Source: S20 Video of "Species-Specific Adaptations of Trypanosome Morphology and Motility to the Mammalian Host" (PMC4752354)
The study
The authors use high-speed light microscopy to compare the cell shape and swimming of livestock-infecting African trypanosomes (Trypanosoma vivax, T. brucei, T. evansi, T. congolense) in blood, in media of different viscosity and among artificial obstacles.

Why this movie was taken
It belongs to the pillar experiments, where PDMS pillars about as wide as red blood cells stand in for blood cells, as a fixed "frozen suspension". T. vivax strain IL 2136, harvested from infected mice and purified, was placed in buffer on an array of identical, evenly spaced pillars (diameter 8 µm, spacing 3 µm). It is an overview in a single panel, greyscale, with no fluorescent marker described. The pillars are the round objects; the trypanosomes are slender flagellates about 20 µm long, with the flagellum attached along the body and its tip at the anterior end. The study's videos were generally recorded at 500 frames per second; playback speed is not stated, and no clock or scale bar is visible. The thin white circle at upper right is not explained.

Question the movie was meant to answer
How do T. vivax cells move, if at all, among regularly spaced obstacles of this size and spacing?

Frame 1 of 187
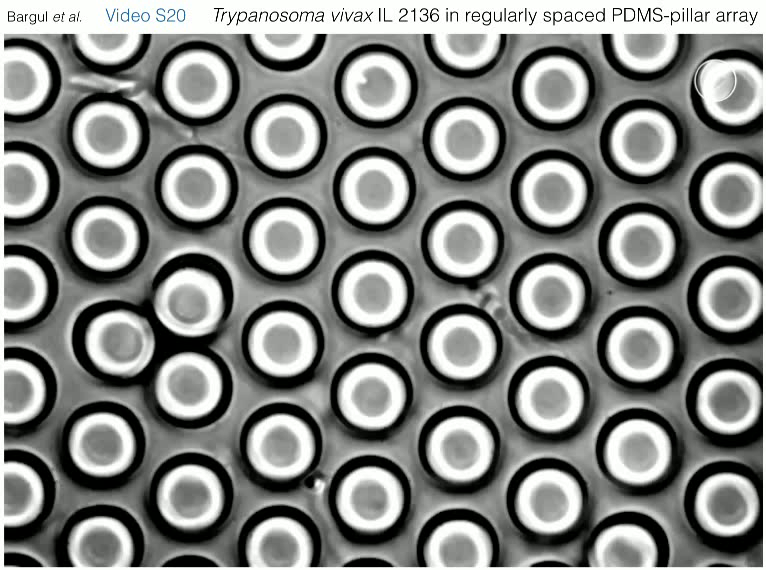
Each *T. vivax* cell is a bloodstream parasite that swims with one flagellum attached along its body. In trypanosomes generally, dynein drives bending of a 9+2 axoneme stiffened by a paraflagellar rod. Waves usually run from the anterior tip toward the base, deforming the whole cell and pulling it forward, tip first; base-to-tip beats can reorient it or back it up. In blood, that wave meets crowded red cells as well as fluid. Here, fixed pillars of red-cell width test whether such contacts hinder the parasite or give it something to push against. The 3 µm gaps are probably wide enough for the slender body but tight for its full bending wave.

At the start, at least one parasite appears to be threaded through the lattice: near the upper-left pillars, a thin, bent body runs obliquely through successive gaps, over roughly the 20 µm expected of one cell. A shorter, wavy body between the central pillars is probably another trypanosome, partly out of focus or hidden, though debris is possible. Three pillars at left lean together, locally closing the passages. One frame cannot show beating, swimming direction or which end is anterior, so whether these cells are travelling or trapped remains open.

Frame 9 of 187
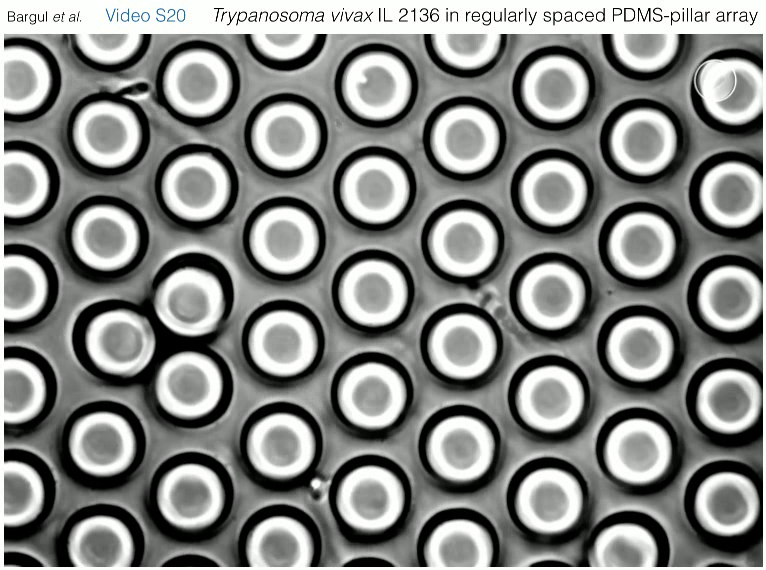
The upper-left *T. vivax* cell draws its rear in while its front gains no ground, so it is active in the gap but not yet clearly travelling. Its rear portion, stretched out beside the pillars, moves roughly 3 µm (judged against pillar spacing) toward the gap. A thinner, tapered part continues obliquely beyond it and flexes, its tip staying at about the same place. The bloodstream form of *T. vivax* is broader posteriorly and tapers to the flagellar tip, so this cell is probably oriented tip first, with tip-to-base waves pulling on the body. The rear also changes in shape and contrast as it reaches the constriction, as expected if the body bends and rolls through focus. Bunching would look the same as a first step of travel, and one short shift cannot separate push-off from ordinary swimming.

The wavy body between the central pillars does not move, so it may be a stuck cell or debris. A compact refractile object between two lower pillars shifts and reorients without leaving its gap; it could be a parasite seen end-on or a jostled particle.

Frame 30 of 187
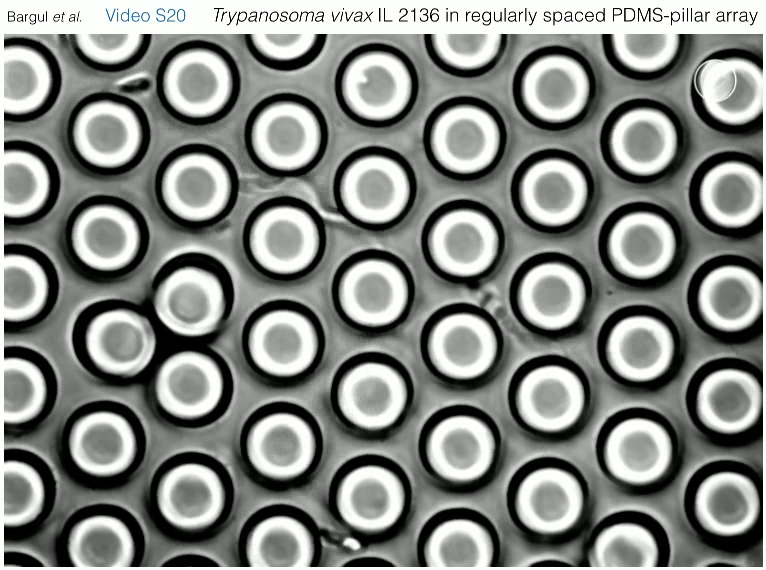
A *T. vivax* cell is now swimming persistently through the lattice, covering roughly 20 µm (judged by pillar spacing), about one body length. After lingering in the upper-left gap it accelerates, slides obliquely between successive pillar pairs, and ends as a long wavy body bent around the pillars' sides. Its course follows a lattice passage, as expected if flagellar waves pull the flexible body forward while the pillars guide it; they may also give each bend something to push on, though wave and contact timing are not resolved here.

A thin process repeatedly reaches several micrometres ahead of the thicker body, which supports tip-first swimming. A compact body stays behind in the first gap, rocking, so a second parasite or particle probably overlapped the swimmer's rear there.

The lower object also proves more than a jostled particle: it stretches out, slips about 6 µm through the adjoining constriction and then pauses, so it is probably a trypanosome seen end-on earlier. The central wavy body remains in place.

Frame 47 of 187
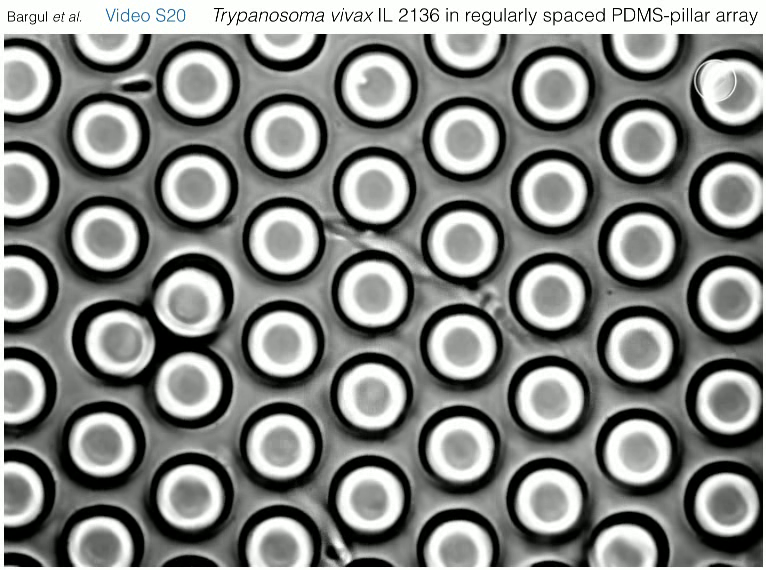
The swimming *T. vivax* keeps to the same oblique passage and covers about 10 µm, one pillar spacing or half a body length, so its progress is sustained. Its advance is uneven: it slows at the middle constriction while bending and shifting focus, then slides on, stretched between the next pillars, until its front nears the stationary central body.

A thin, tapered end repeatedly projects ahead of the thicker body, which again supports the tip-first reading. Flagellar waves travelling back from that tip would pull the cell forward, while the narrow passage probably limits sideways swing and keeps it on course. Neither wave direction nor push-off from pillars is resolved.

The lower parasite reorients: a slender, wavy extension appears in the passage above its compact end, which stays almost in place. It may be probing with its flagellar end, or have rolled into focus. The upper-left body only rocks in its gap, so pillar contact does not affect every cell equally.

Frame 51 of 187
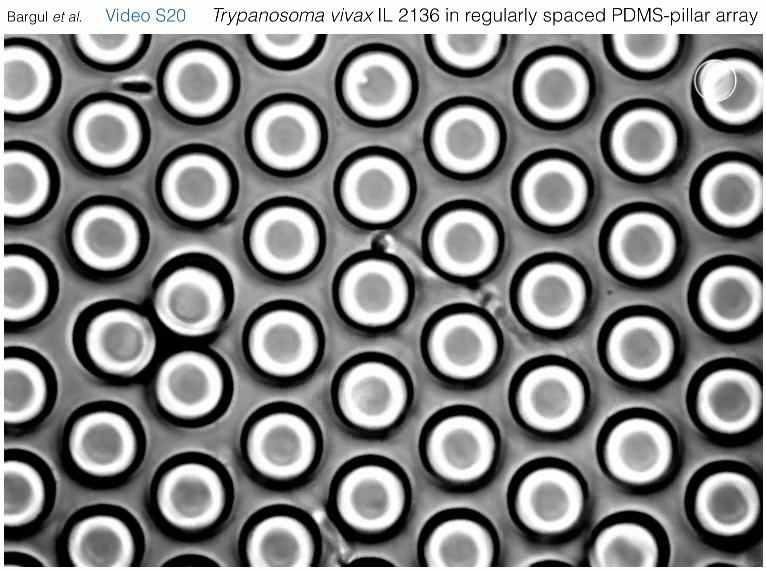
The swimming *T. vivax* is hauling its rear into the tight gap between two central pillars, so its forward movement continues. The trailing end, stretched out behind this gap at first, moves up about 6 µm, roughly a quarter of a body length, and now sits squarely between the pillars. On the way it alternates between a compact, high-contrast blob and a short streak, probably because the thick posterior rolls and bends through focus as flagellar waves pass along it. The slender part still lies ahead, curved against the next pillar, which supports tip-first swimming.

The front has not clearly passed the stationary central body, so part of the rear's advance may reflect the cell bending or tilting out of focus. Contact with pillars on both sides could offer push-off, but could equally just guide it.

The lower parasite bends its slender extension and shifts its brighter parts without leaving its passage, so it is active but not travelling. The central body is unchanged.

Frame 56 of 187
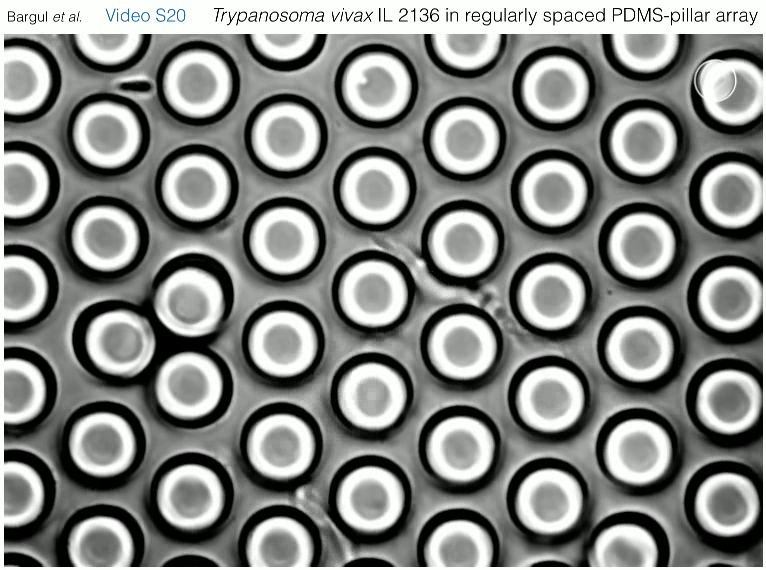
The swimming *T. vivax* mostly changes shape here and travels little. Its trailing end stays near the gap it entered, first as a compact spot that rocks by about 1 µm, then opening into a slender streak. By the end, roughly 14 µm of body lies along the passage in an S, curving under one pillar and over the next, with its front overlapping the stationary central body. A flagellar wave passing along the cell, with some roll, would probably straighten the end that stood tilted out of focus. The pillars seem to set where the body bends, but thrust from these contacts is not shown.

The exposed trailing end shows that the earlier blob was probably an end-on view. The front is fainter and thinner still, a fine process reaching into the central body, so the tip-first reading holds.

The lower parasite's upper end flexes and extends about 3 µm along its passage. The upper-left and central bodies hardly change.

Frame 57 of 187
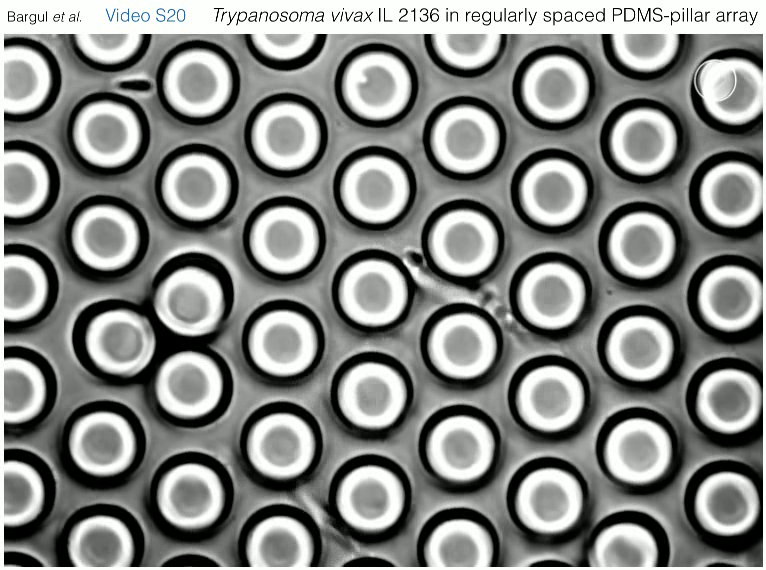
The *T. vivax* swimmer beats in place over this single frame step, with no clear advance. Its trailing end, a slender streak reaching about 5 µm behind the gap, is now a compact, high-contrast spot at the gap's mouth, while the middle of the body stays curved between the same pillars. This spot-to-streak-to-spot sequence fits an end that repeatedly tilts or rolls through focus as flagellar waves bend the cell. The end could also have been drawn quickly into the gap, but the unchanged mid-body makes that less likely. So large a change between neighbouring frames means individual strokes are sampled too coarsely here to read wave direction or push-off from pillars.

A bright point appears just beyond the central beads, in line with the swimmer, and is probably the swimmer's own front slipping past them; the beads keep their place and shape. The lower parasite loses its bright, beaded upper end and shows a smoother, straighter streak in the same passage, so it is probably flexing or rolling too. The upper-left body is unchanged.

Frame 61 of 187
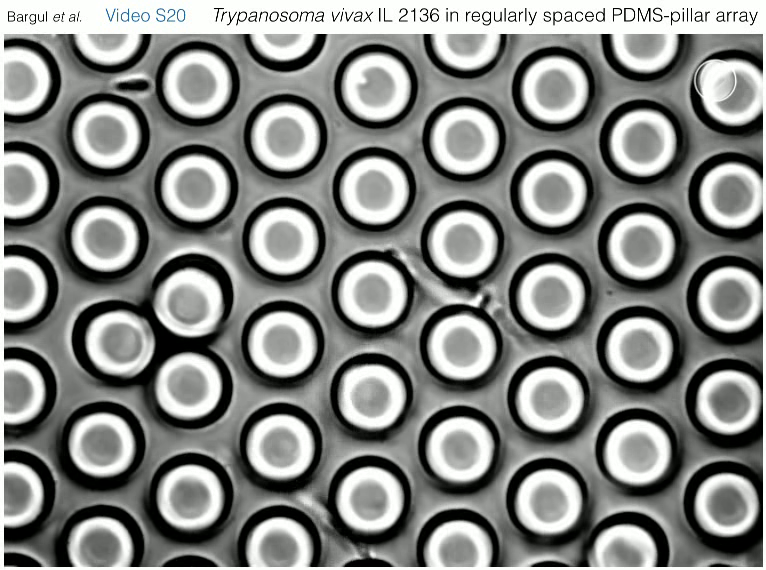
The *T. vivax* swimmer is still bending in place, and its flagellar activity brings no net advance of its rear. Its trailing end holds as a compact spot at the gap's mouth, then flattens against the pillar and opens into a thin streak reaching about 3 µm back around the pillar's edge. The mid-body stays curved through the same passage, so this is probably the end swinging and rolling back into focus, not the cell backing out. The swing unfolds over several frames, so slow movements of a whole end are resolved here, though individual waves and push-off are not.

Ahead, the swimmer's thin front hooks and then stretches across the central beads to a point about 2 to 3 µm beyond them, while the beads do not shift. The apparent change in the beaded region is therefore the front beating across a static object, and the gap is open to it.

The lower parasite's body fades and reappears in its passage, its far end reaching perhaps 2 µm further, consistent with flexing or a small slide. The upper-left body is unchanged.

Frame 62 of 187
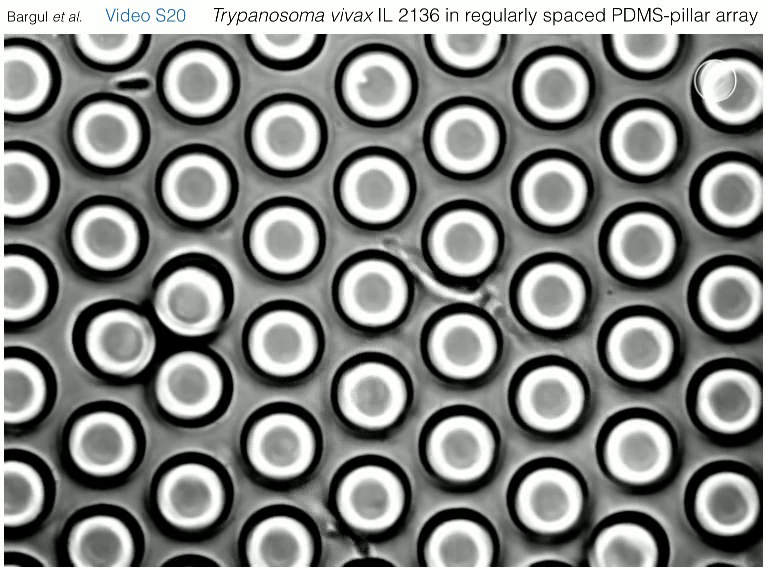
The *T. vivax* swimmer keeps bending in place during this single frame step, with no net advance. Its mid-body sharpens from a broad, blurred band into a smooth, slender arc between the same two pillars, while the trailing end reaches about 1 µm further back and fades. Bending or rolling as a flagellar wave passes would bring one stretch of the cell into focus and tilt another out, so the small rearward reach is probably not backing up. The arc follows the pillar's curve, consistent with the pillars limiting how the body can bend, but contact alone does not show push-off.

The lower parasite changes more: the smooth streak at its upper end largely disappears, leaving a dark, kinked stretch about 4 µm long further down the same passage. It has probably flexed or rolled out of focus again, although a quick withdrawal is possible. The upper-left and central bodies stay put.

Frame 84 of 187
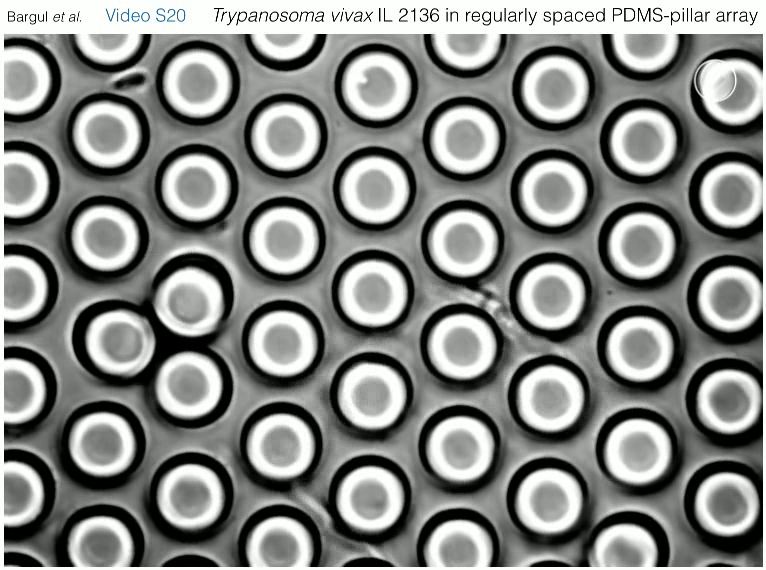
The *T. vivax* swimmer is moving forward again, so the pause at the central gap was a delay and not entrapment. Its trailing end, stretched out behind the gap at first, draws up beside the left-hand pillar as a compact spot, then slips between the pillars. By the end the gap is nearly clear, a rear advance of roughly 8 to 10 µm, about half a body length. The front gains about as much: it passes the central beads and now lies curved under the pillar beyond them, roughly 10 µm past the gap. Both ends have moved together, so this is travel and not just bunching. Flagellar waves are probably pulling the body on while bending and roll carry parts of it out of focus; push-off from the pillars remains unproven.

The beads stay unchanged as the body slides over them, which fits debris or a dead cell. The lower parasite's upper end returns, alternating between bright spot and streak, and finally reaches about 4 µm further up its passage. This favours flexing or rolling over the withdrawal I considered, perhaps with a small slide. The upper-left body only rocks.

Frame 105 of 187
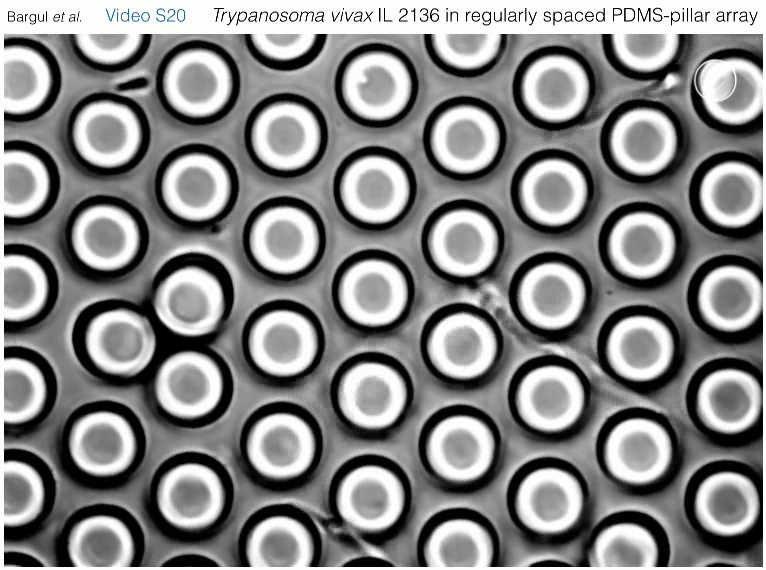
The *T. vivax* swimmer has threaded past the central beads and is travelling on through the lattice. Its slender body now lies wavy between the next pillars along the same oblique passage, front and rear both roughly 10 to 12 µm (judged by pillar spacing) further on. A thin end repeatedly flicks ahead of the body, as expected if the flagellar tip leads and its waves bend and roll the cell through focus. The beads stay in their gap, an immobile cell or debris that did not block the swimmer.

As the swimmer's rear leaves, a hazy, shape-changing body rises beside the pillar below and settles around the beads. It is probably another trypanosome coming in above or below the focal plane.

A further trypanosome enters from the upper right and slides obliquely inward between successive pillars, a fine process ahead of its darker body; its trailing end finishes as a bright spot. A second cell following the lattice strengthens the view that pillars steer these parasites and do not stop them. Active push-off remains unresolved.

The lower parasite flexes between streak and kinked forms without travelling, and the upper-left body only rocks.

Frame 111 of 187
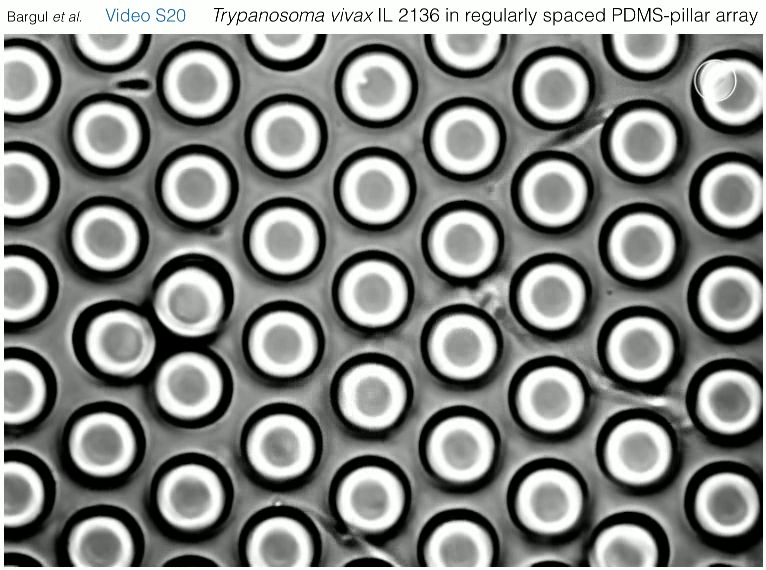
Both travelling *T. vivax* cells keep swimming through the lattice, on separate oblique passages. The first advances its rear by about 5 µm, a quarter of a body length, and its front by about 3 µm. It now lies bent between the next pillar pair, its front close to the pillar beyond. The rear gains more than the front, so the cell is starting to bunch or tilt there.

The second cell pulls its bright trailing end out of the entry gap and reappears as a slender streak one gap further in, its rear about 8 µm ahead. A faint dark speck beyond a fine process is probably its flagellar tip. Covering more ground than the first in the same frames, it shows that cells in one array differ in pace. Flagellar waves probably roll the body through focus while pulling it along, with pillars redirecting each bend; push-off remains unproven.

The hazy body stays by the central beads as a bright, blurred spot, probably a cell standing on end out of focus; the beads themselves do not change. The lower parasite hardly moves, and the upper-left body rocks in place.

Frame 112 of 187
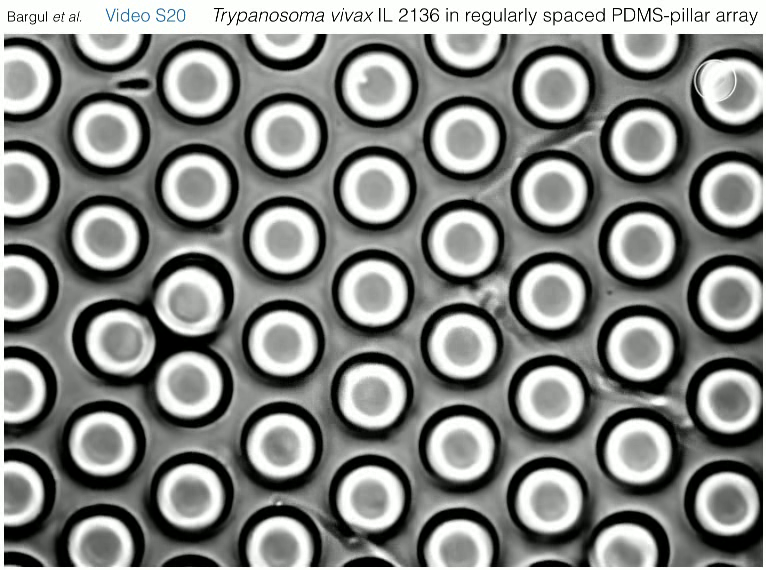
The second *T. vivax* cell keeps swimming over this single frame step and shows its slender front. A thin, nearly straight process now runs from the thicker body between the pillars to about 7 µm ahead, ending in the small dark speck I took for its tip. Rear and speck both move forward by about 2 µm, so the whole cell is advancing, and bending or rolling has brought the fine process between them into better view.

With the thicker part trailing, roughly 14 µm of this cell spans successive gaps. That taper supports tip-first swimming in this cell, with the thin flagellar end probably finding the passage before the body follows. Wave direction and push-off remain unresolved.

The first swimmer stays bent between its pillars, and the central, lower and upper-left bodies hardly change.

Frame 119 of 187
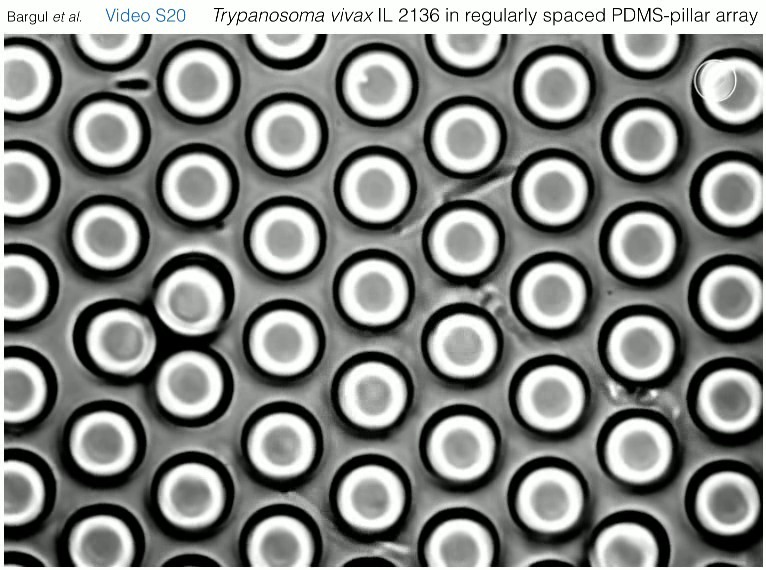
The second *T. vivax* cell swims steadily on through the lattice, its rear and front both advancing about 11 µm, or half a body length. The step is spread over all these frames, about 1.6 µm each, with no real pause even as the cell fades and sharpens. The darker, thicker part now lies between the next pillar pair, and a thin process again reaches into the passage beyond. The recurrence of this slender leading end strengthens the tip-first reading for this cell, with the flagellar tip probably leading and the pillars keeping the body on course.

The first swimmer bunches up instead. Its thin front briefly reaches into the passage beyond, then its long wave collapses into short, bright lobes between the same pillars, with its rear drawn in by perhaps 2 µm and no gain at the front. Tight bending or tilting of a cell held up at the gap would explain this.

The lower parasite unfolds from a kinked shape into a long, shallow wave, its upper end dim but in nearly the same place, so it is active without clear travel. The central beads and upper-left body stay put. Push-off remains unresolved.

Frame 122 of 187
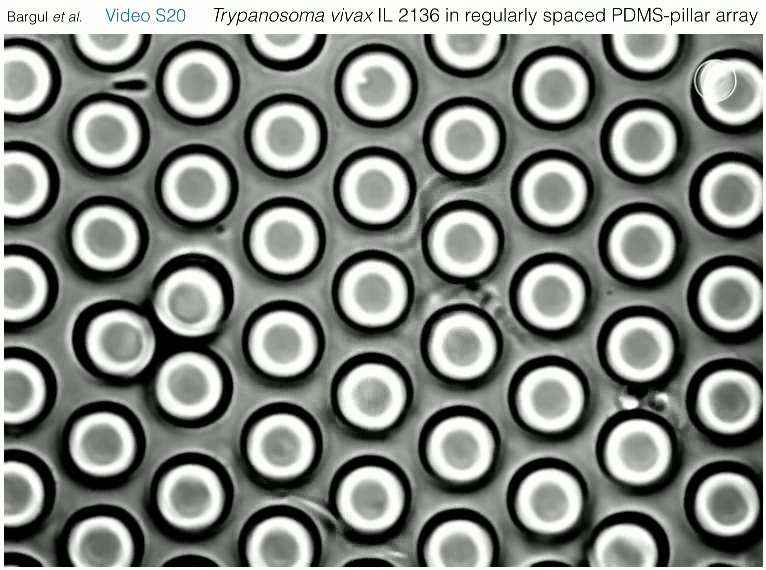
The second *T. vivax* cell bends sharply around a pillar while still moving forward. Its nearly straight, oblique body flattens into a shallow wave between the pillars and finally steps down around the near side of the lower one. The rear draws in by roughly 3 to 4 µm, and the thin front gains about as much, turning into the passage beyond the pillar. A flagellar wave probably produces this bend, and the flexible body lets the cell follow the pillar's curve. The fit suggests close contact, but does not tell pushing off from being deflected.

The first swimmer gathers its lobes into a tight, high-contrast knot in its gap, the rear moving in by perhaps 2 µm more. A faint, thin curve beyond is probably its front, so it may be squeezing through, though tilting could look similar.

Beside the central beads a body sharpens into view over the pillar's top edge, changing shape while the beads do not. It is probably the hazy cell that settled there earlier, now nearer the focal plane. The lower parasite's upper streak sharpens and reaches slightly further, and the upper-left body stays put.

